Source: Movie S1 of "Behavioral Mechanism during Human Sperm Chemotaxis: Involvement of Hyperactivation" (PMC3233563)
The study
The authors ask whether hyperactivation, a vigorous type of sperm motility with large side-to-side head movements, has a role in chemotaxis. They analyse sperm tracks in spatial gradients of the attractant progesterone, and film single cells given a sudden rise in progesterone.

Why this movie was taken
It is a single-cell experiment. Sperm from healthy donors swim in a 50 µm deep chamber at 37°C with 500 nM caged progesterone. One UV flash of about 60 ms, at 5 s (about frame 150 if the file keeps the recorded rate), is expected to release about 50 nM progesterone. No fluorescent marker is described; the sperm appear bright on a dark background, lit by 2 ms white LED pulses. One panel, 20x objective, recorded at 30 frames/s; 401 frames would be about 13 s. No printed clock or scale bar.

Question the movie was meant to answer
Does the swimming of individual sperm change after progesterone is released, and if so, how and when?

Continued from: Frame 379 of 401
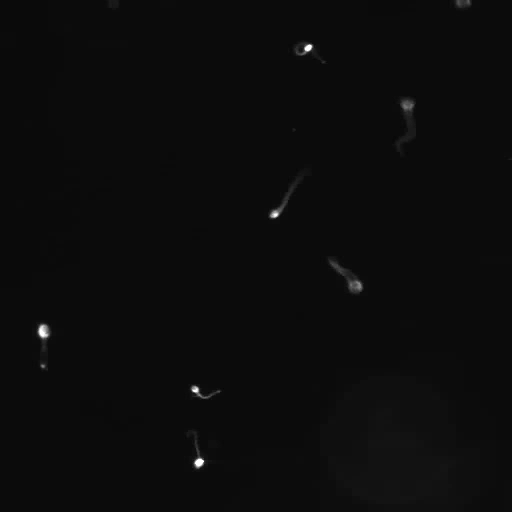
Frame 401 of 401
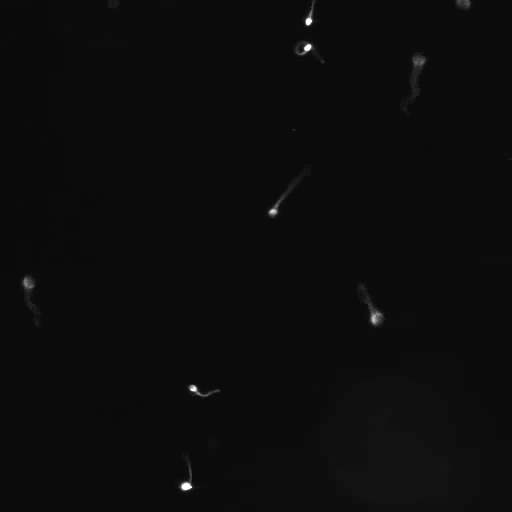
Most free sperm end the movie in progressive swimming, 7.1 to 7.8 s after the flash began, so strong bending is no longer common although freed progesterone should persist. The right-hand upward swimmer and the lower-left swimmer each cover nearly a flagellar length in 0.73 s, close to baseline pace, with headings largely held. The slow lower swimmer, once the fast leftward one, still gains little ground as its tail curves to one side and then the other and its head swings. Some tails briefly foreshorten to a bright tip, consistent with three-dimensional beating.

The short-tailed sperm's tail flattens and curves again, so it is weakly active, not rigid. The folded sperm is unchanged.

Overall, seven of about eleven free swimmers turned, bent asymmetrically or slowed between about 0.5 and 2.3 s after the flash. Several recovered within a second or so; one bent repeatedly until about 5.6 s, one stayed slow and one stayed folded. The others showed no clear response while in view. A transient CatSper-driven calcium rise is the likely cause, but calcium was not measured, and this movie has no flash-only control.

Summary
Human sperm steer by changing the symmetry of a dynein-driven flagellar beat. In other work, progesterone opens CatSper and calcium rises rapidly, first as a transient and then as a smaller sustained elevation (PMC12458478); this calcium makes the beat more asymmetric. For the first 5.5 s, most free cells swam progressively along straight or gently curved paths, probably rolling, with some deep but alternating bends. The uncaging light appeared at about 5.5 s and spanned three frames.

Free swimmers did not change at once. About 0.5–0.7 s after the flash began, one sperm curled its tail and turned by about a right angle. One slowed from about 1 s, two bent strongly to one side at 1.2–1.4 s, and three more looped, hooked or folded by 2.3 s. The central sperm bent deeply to both sides in turn with wide head swings, resembling brief hyperactivation, then swam on. Recovery was uneven: several cells were progressive again within about a second, the lower-right cell stayed folded until about 3.4 s and bent deeply again until about 5.6 s, the former leftward swimmer stayed at less than half its pace to the end, and one cell remained folded.

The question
The movie answers this partly. About seven of eleven free swimmers change between 0.5 and 2.3 s after the flash: a progressive beat gives way to one-sided bending, sharp turns, hyperactivation-like head swings or slowing, often followed by progressive swimming on a new heading. No free swimmer stalled or turned sharply in roughly 35 cell-seconds of tracked baseline, whereas the seven changes fall within about 18 cell-seconds. Frames 1–166 give the baseline, 167–170 the flash and its end, 181–236 the onset, and 236–345 most of the recovery. The sharp rightward and right-hand upward swimmers showed no obvious response; two others left within 1.5 s.

The timing supports a progesterone effect but does not prove it. There is no flash-only control, calcium was not measured, few cells can be followed throughout, and contacts with glass or neighbors at unknown depth could explain some turns. Two weak cells that restarted or stopped beating within 0.4 s of the flash had also done so spontaneously. One sudden rise also cannot show how cells steer in a gradient.

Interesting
Onset ranges from about 0.5 to 2.3 s although the flash reached the whole field. Cells may differ in capacitation, CatSper sensitivity or beat phase. I am moderately confident of the spread, but less so that every change is a response. Calcium imaging with repeated flashes and flash-only controls would test this.

Several sperm recover within seconds while progesterone should remain, suggesting adaptation through calcium clearance or CatSper desensitization; yet one bends again after opening, and elsewhere some donor sperm show calcium oscillations after a higher dose (PMC5972555). I am fairly confident of the recovery and the repeat, but the mechanism is a guess. A second flash during recovery, with flagellar calcium imaging, would test whether cells still respond; blocking calcium extrusion would test clearance.

The swimmer from the upper right swims normally until about 2.1 s, folds within about 0.2 s and stays folded to the end, unlike the lower-right cell, whose loop opened. It may have lasting high calcium, be attached, or have been damaged. My confidence in any cause is low. Non-adhesive chambers and calcium imaging would separate these, with CatSper inhibition testing whether the fold depends on that channel.

